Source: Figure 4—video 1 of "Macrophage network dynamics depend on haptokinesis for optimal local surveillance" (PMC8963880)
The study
The authors ask how cell shape, contractility and integrin adhesion receptors affect the movement of mouse macrophages and their surveillance of tissue, using 3D gels and living mice.

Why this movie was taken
It tests in living tissue what β1 integrin does when resident macrophages face a local injury. Two-photon intravital microscopy of the ear skin dermis of anaesthetised adult mice; a focused laser pulse makes a small wound (15–30 µm region) just before recording. Parts are shown in sequence, with title cards: first control (WT Lyz2-GFP/+), then Vav1-iCre Itgb1 fl/fl Lyz2-GFP/+, in which β1 integrin is deleted in blood-forming cells and their descendants. GFP marks dermal macrophages, shown as a glow heatmap (brighter colour, more signal); neutrophils were depleted with anti-Ly6G antibody. The wound is marked as an orange area; its autofluorescence was masked. Frames are maximum projections of 10–15 µm stacks, one per minute, for 90 min. Scale not stated for the movie.

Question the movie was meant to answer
How do the protrusions and cell bodies of dermal macrophages behave after a laser wound, with and without β1 integrin?

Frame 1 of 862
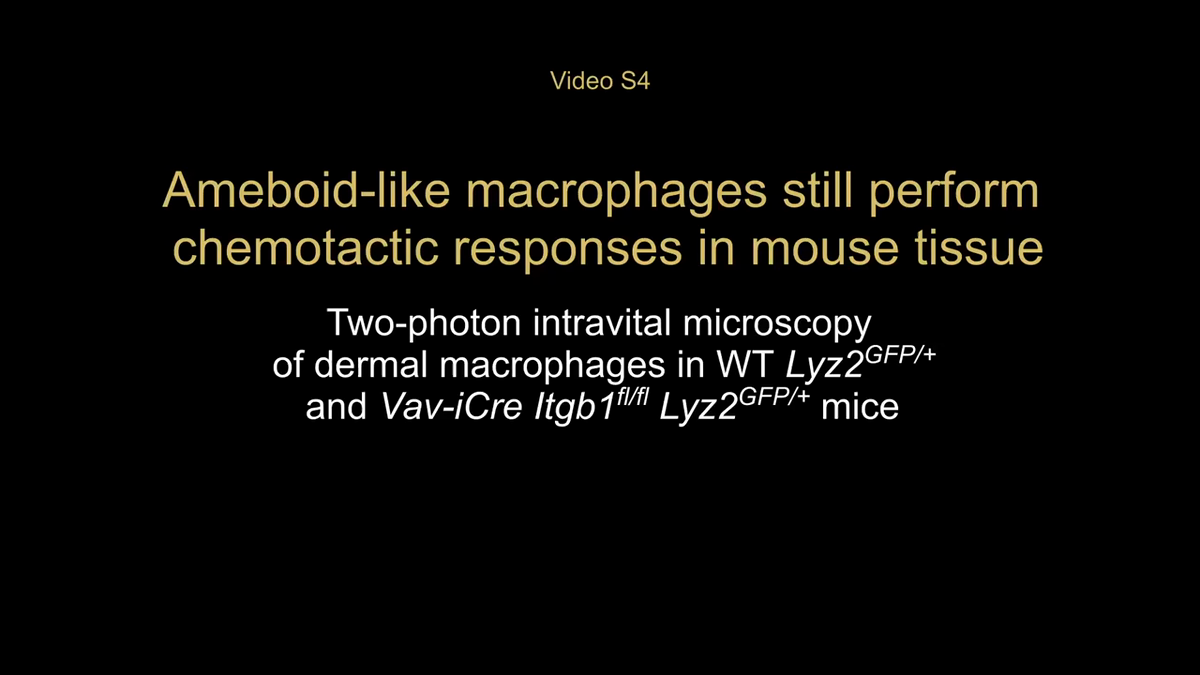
The system is the population of resident macrophages in the mouse ear dermis, sessile sentinels that sit among collagen fibres and survey their surroundings mainly by extending and retracting protrusions. In other tissues, damaged cells release ATP and related signals, and nearby macrophages sense these through G-protein-coupled receptors, polarise actin toward the source and send processes that cloak small lesions, which can limit neutrophil swarming. Here neutrophils are depleted, so Lyz2-driven GFP should report mostly macrophages.

β1 integrin pairs with several α subunits to bind collagen, fibronectin and laminin, and links them through talin to actin. It should therefore give a protrusion something to pull on and help hold the cell stretched. Without it, a macrophage would probably round up and depend on actin flow and actomyosin contraction, in an ameboid manner. The laser wound asks whether losing this anchorage blocks detection of the damage, or only changes how the cell gets there: by reaching with protrusions or by moving its whole body.

No tissue is visible yet; this card names the two genotypes and states the authors' conclusion that ameboid-like macrophages still chemotax. The resting cell shapes and the wound response remain to be seen.

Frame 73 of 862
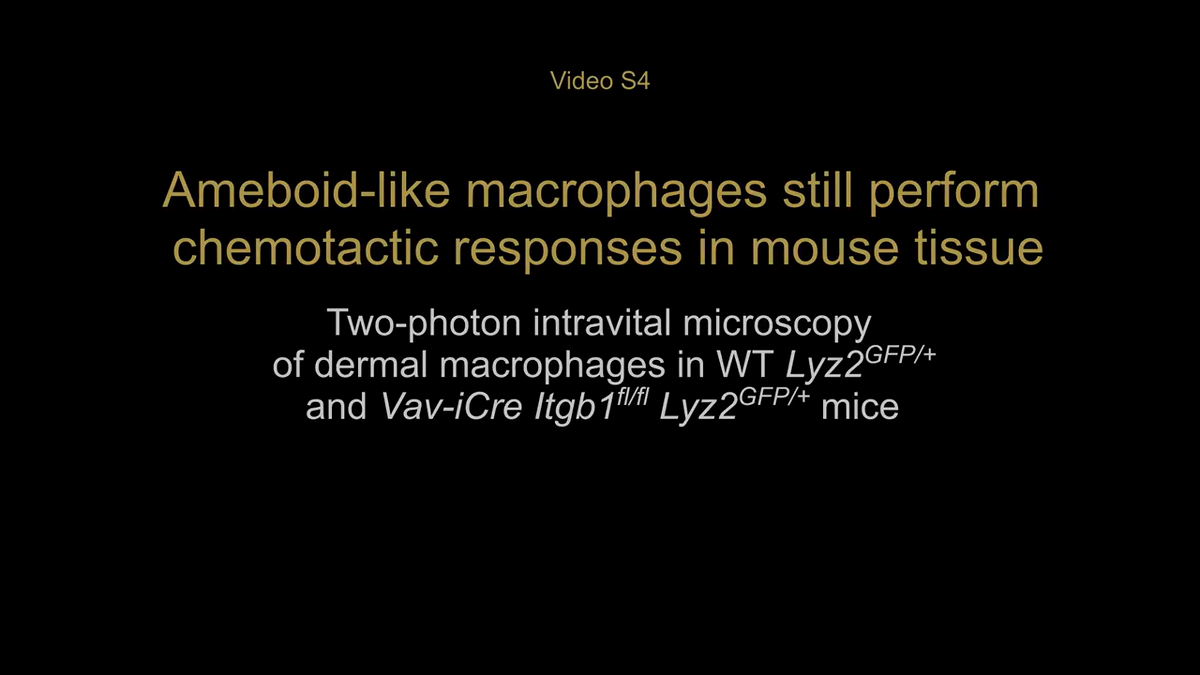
The macrophages have still not been shown: the same title card is only fading out, so this interval says nothing yet about resting cell shape or the response to the wound.

The control cells, due first, will set the baseline for the comparison. If β1 integrin normally anchors dermal macrophages to the matrix, wild-type cells should probably keep their bodies in place and send protrusions toward the damage. β1-deficient cells, if they still sense the same signals, would more likely bring the whole cell body along. Because Vav1-iCre deletes the gene throughout the blood lineage from development onward, any difference seen later could also reflect long-term adaptation of the macrophages or altered positioning in the dermis, and not only the missing grip at the moment of injury.

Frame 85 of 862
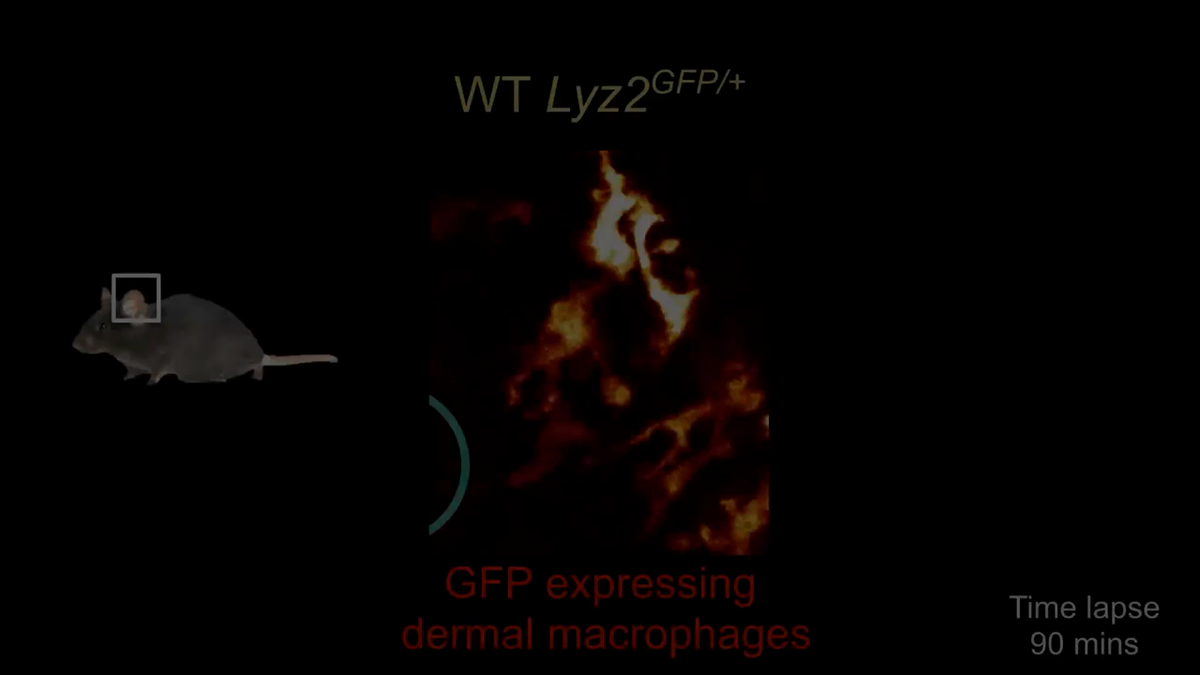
The wild-type macrophages now appear in the ear dermis, and their shape fits cells held stretched by adhesion. Several are elongated and branched, drawn out into tapering processes. One brightly GFP-positive cell group has a narrow strand linking two thicker parts, and dimmer cells farther down send thin, roughly parallel arms through the tissue, perhaps following collagen fibres, which are not labelled here. β1 integrin probably helps anchor such arms so that they can bear tension, but a single time point cannot show this. Compact GFP spots could be rounder cells or processes seen end-on in the projection.

The arc at the tissue edge probably marks the wound. Little GFP lies beside it, so macrophages would have to bridge a gap to reach the damage. No cell is yet clearly oriented toward it, and because the scene is still fading in, GFP brightness says nothing about activation. This is the baseline against which later reaching or body movement can be judged.

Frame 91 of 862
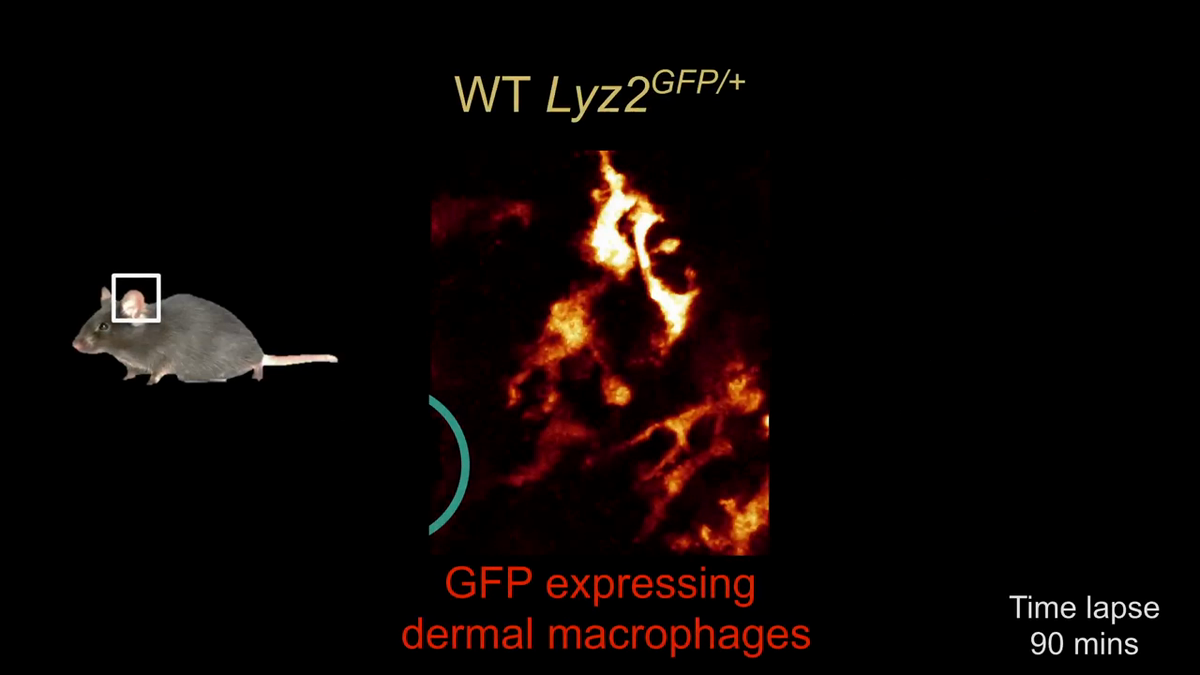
The wild-type macrophages are still shown at their first time point: the opening image is held while the scene fades in, so the brightening is not a rise in GFP, and their unchanged shape does not show that the cells are at rest. This is still the starting arrangement.

The fuller signal does refine the anatomy. The mid-field macrophage sends several processes from one body, and a thin strand seems to join it to the compact spot below. That spot is therefore more likely a swollen process end than a separate round cell, although overlap in the projection could mimic a link. Such a branched form lets a sessile cell sample a wide area without moving its body, probably with adhesions holding the arms out against cortical tension.

The dim cell nearest the presumed wound already has a tapering arm pointing roughly toward it. With no time elapsed, that arm may simply be resting shape, and it cannot yet be read as chemotaxis.

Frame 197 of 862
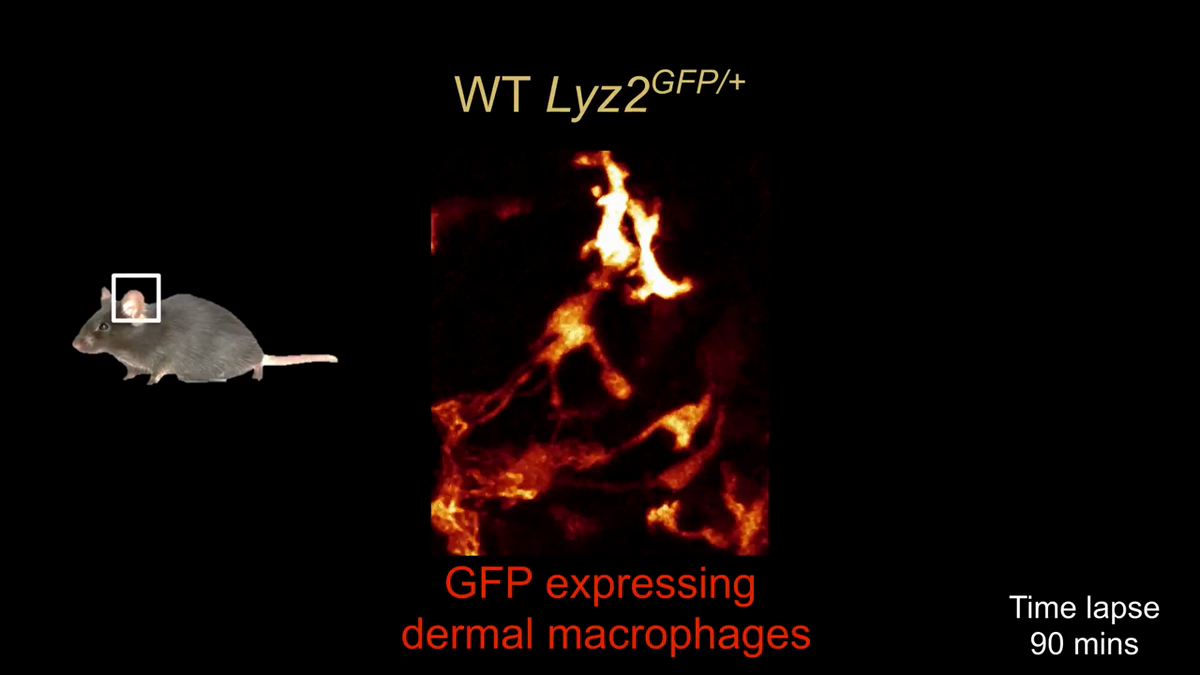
The wild-type macrophages now respond to the wound mainly by reaching toward it, which also makes the resting arm noted earlier a plausible early base for chemotaxis. The response shows within the first minutes of recording: the mid-field cell's wound-side processes lengthen into thin strands that reach the wound margin after about 10 min, while its body stays put and its bulb-tipped process persists. This probably reflects actin polymerisation biased by a damage signal such as ATP, with adhesions anchoring the body against the pull of the arms.

The dim cell beside the wound spreads and gains GFP signal, perhaps partly by moving into the imaged depth. Farther away, a branched cell gathers its far swelling into its body and keeps one long arm pointing woundward, so some body movement accompanies reaching. The brightest group comes apart into two bodies, and the one farther from the wound shortens its lower arm; neither clearly approaches.

GFP-positive material now lines the damaged area, consistent with early cloaking. Some of it appears at the field edge and may belong to macrophages arriving from outside.

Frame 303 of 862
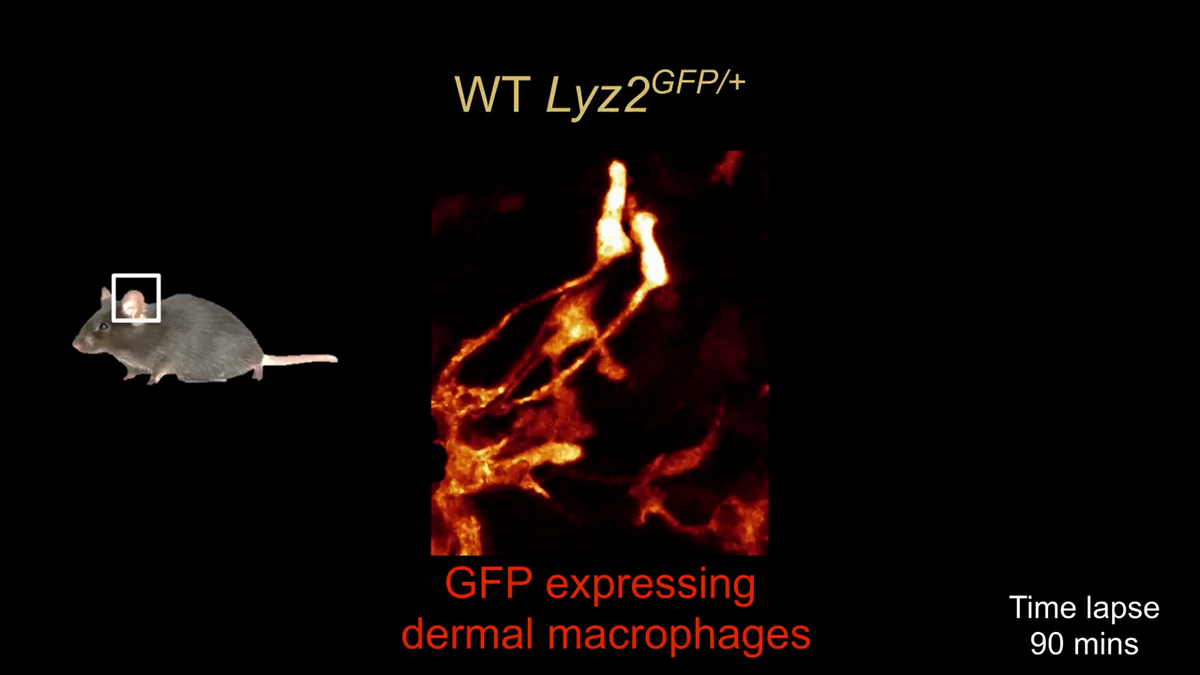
The wild-type macrophages now use two modes at once, reaching and moving their bodies. The two brightest cells, which had not yet approached the wound, first put out short, branching processes and then commit to long arms. The upper one apparently sends a bright-tipped process along the mid-field cell's body and woundward strands, reaching the margin about 40 min into recording, perhaps using its neighbour or a shared matrix track as a guide. It then sends a second arm by a separate path, while its partner's arm grows past the far side of the mid-field cell; both end at or close to the GFP-rich wound margin. Their bodies do not advance but lose side projections and become smooth and slender, as if membrane and actin were being drawn into the fronts and actomyosin were suppressing the rest.

The farther cell instead translocates: its body slides woundward along the arm it had already extended, briefly as two swellings, perhaps cytoplasm and nucleus squeezing through in turn. The mid-field body stays put, so adhesion does not dictate a single behaviour.

At the margin, thin GFP-positive material gathers into a compact, bright body, and processes from several cells converge there, consistent with continued cloaking.

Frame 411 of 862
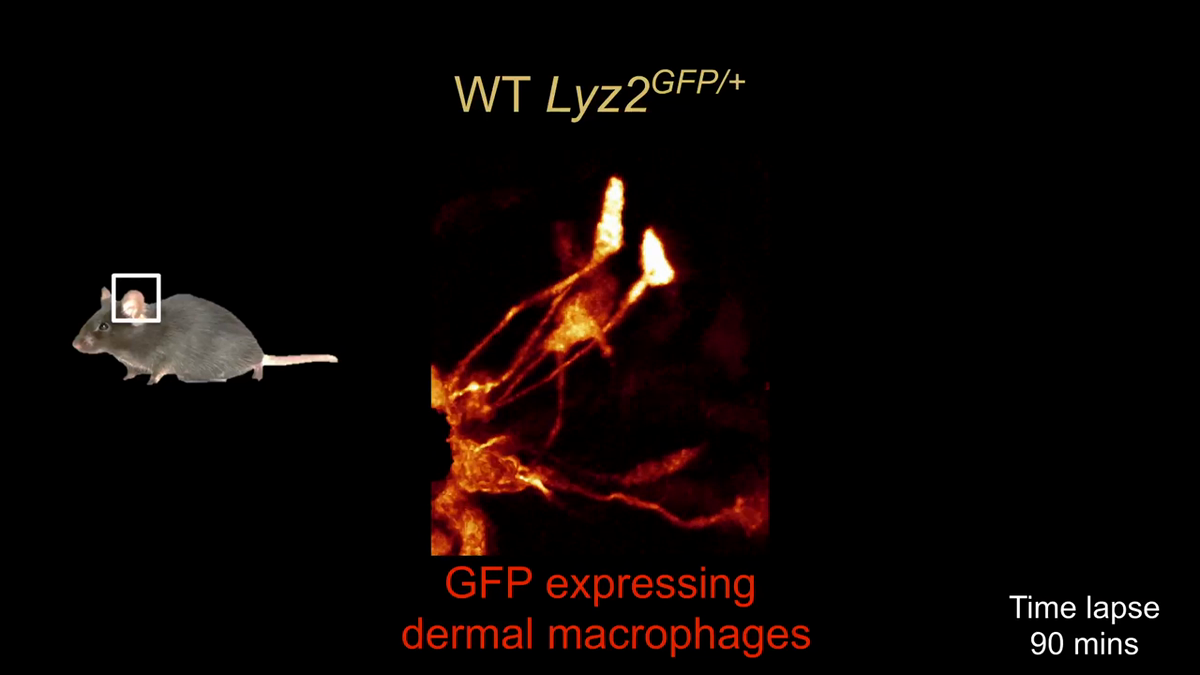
The wild-type macrophages are consolidating a cover at the wound, with new arrivals mostly joining by arm. The cell at the far field edge grows one process steadily across the open dermis until it joins the GFP-rich margin, while its body stays behind. Its forked tip is lost as the arm advances, so protrusion has probably been focused into one front. The neighbouring spindle-shaped cell keeps a thin strand to the wound, pulls in its tail and slides slightly forward.

The translocating cell completes its arrival: its trailing swelling draws into the margin, lingers as a small round lobe, then merges with the lacy GFP there. The bright mass in front of it vanishes and returns between single minutes before going for good, too abruptly for a cell flattening, so a change in imaged depth is likelier. The area covered by GFP hardly grows overall, so the cover is largely in place.

The brightest pair and the mid-field cell hold their arms without body advance, though the latter's bulb-tipped process shortens.

One dim cell does the opposite. Its body withdraws from the wound side and apparently passes the mid-field cell, leaving a long, thin thread behind. Perhaps the margin is crowded, or it follows another cue; attraction is not universal.

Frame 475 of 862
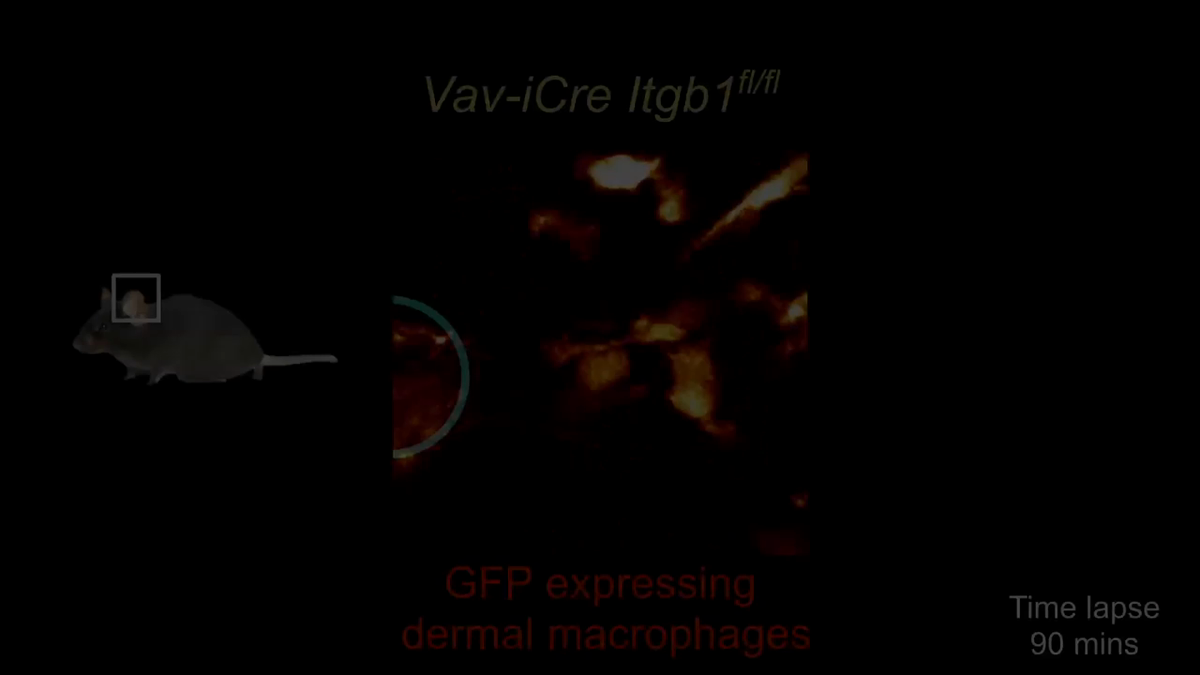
The scene passes from the wild-type macrophages to those lacking β1 integrin. The wild-type cover ends with several arms still stretched to the wound margin and most of their bodies left behind. Its complete stillness before the fade is probably a held last image, so it does not show that the response had reached a plateau.

The β1-deficient macrophages mostly start as compact, blocky bodies with few, short processes, which fits the expected loss of matrix anchorage, with cortical tension probably drawing the cells in. They are not uniformly round: one is a long, straight spindle, and a thin strand extends from the mid-field group toward the wound. Confinement between collagen fibres, or αv or β2 integrins, could support such shapes.

A wide gap separates the nearest large bodies from the marked wound. The weak signal inside it could be cell material or residual autofluorescence. Chemotaxis cannot be judged yet, and the fade-in makes faint processes easy to miss.

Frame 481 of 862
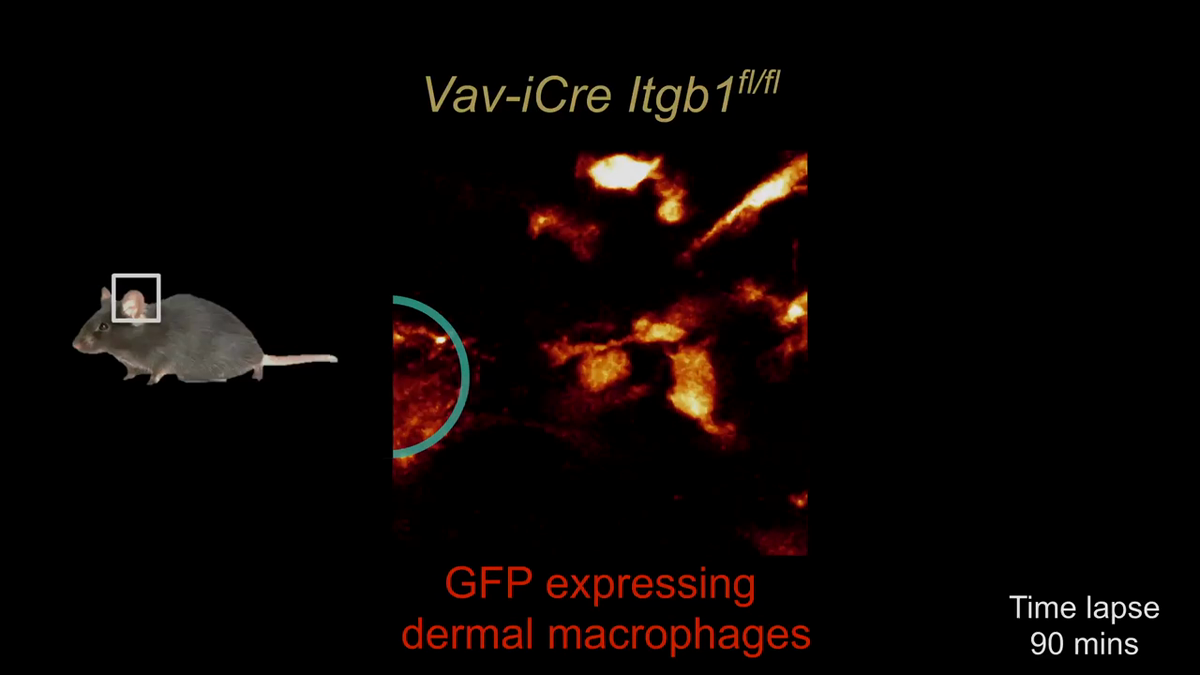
The β1-deficient macrophages are still shown at their first time point. The opening image is held as the scene finishes fading in, so the brightening is not a GFP response and the unchanged shapes do not show that the cells are quiet.

The fuller signal supports the compact shapes described earlier but shows that these cells are not without processes. The upper mid-field cell has a thin woundward strand ending in a broader, ragged tip. The blocky cell beside it tapers away from the wound, and the brightest cell seems joined to a small rounded lobe by a narrow bridge. Losing β1 integrin therefore does not abolish protrusion; actin polymerisation, with other integrins or confinement by the matrix, could sustain these forms.

The gap noted before is not quite empty, since faint strands lie between the group and the wound. Those strands could be thin processes or matrix signal. With no time elapsed, the woundward strand is not yet evidence of chemotaxis.

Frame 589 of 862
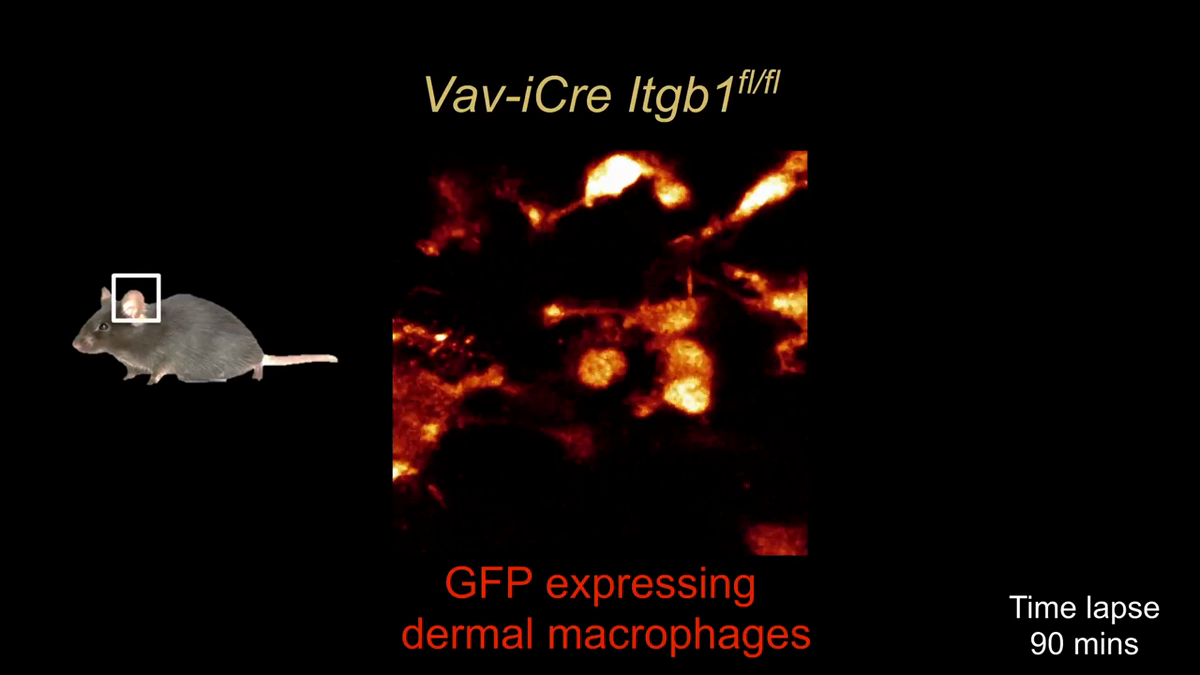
The β1-deficient macrophages do sense the wound, and the clearest responder moves its whole body there. From the first minutes, the upper mid-field cell slides along its woundward strand, passes over its rounded neighbour while sending a thinner process ahead, then crosses the gap as a compact body and spreads at the wound margin, all within about 15 min. Its strand was thus probably the leading edge of a migrating cell. Actin flow and actomyosin contraction, with friction from confining matrix or other integrins, could drive this without β1 anchorage.

Arm-reaching is not lost. The dimmer cell behind keeps its body nearly in place while steadily lengthening a thin, bulb-tipped arm woundward, and the brightest cell later extends a long process. The blocky cell draws in its rear taper and rounds up, while its rounded neighbour stays put.

A bright, ring-like cell appears briefly in the upper dermis, perhaps passing through the imaged depth. GFP signal around the wound increases only slightly so far, consistent with the first arrival.

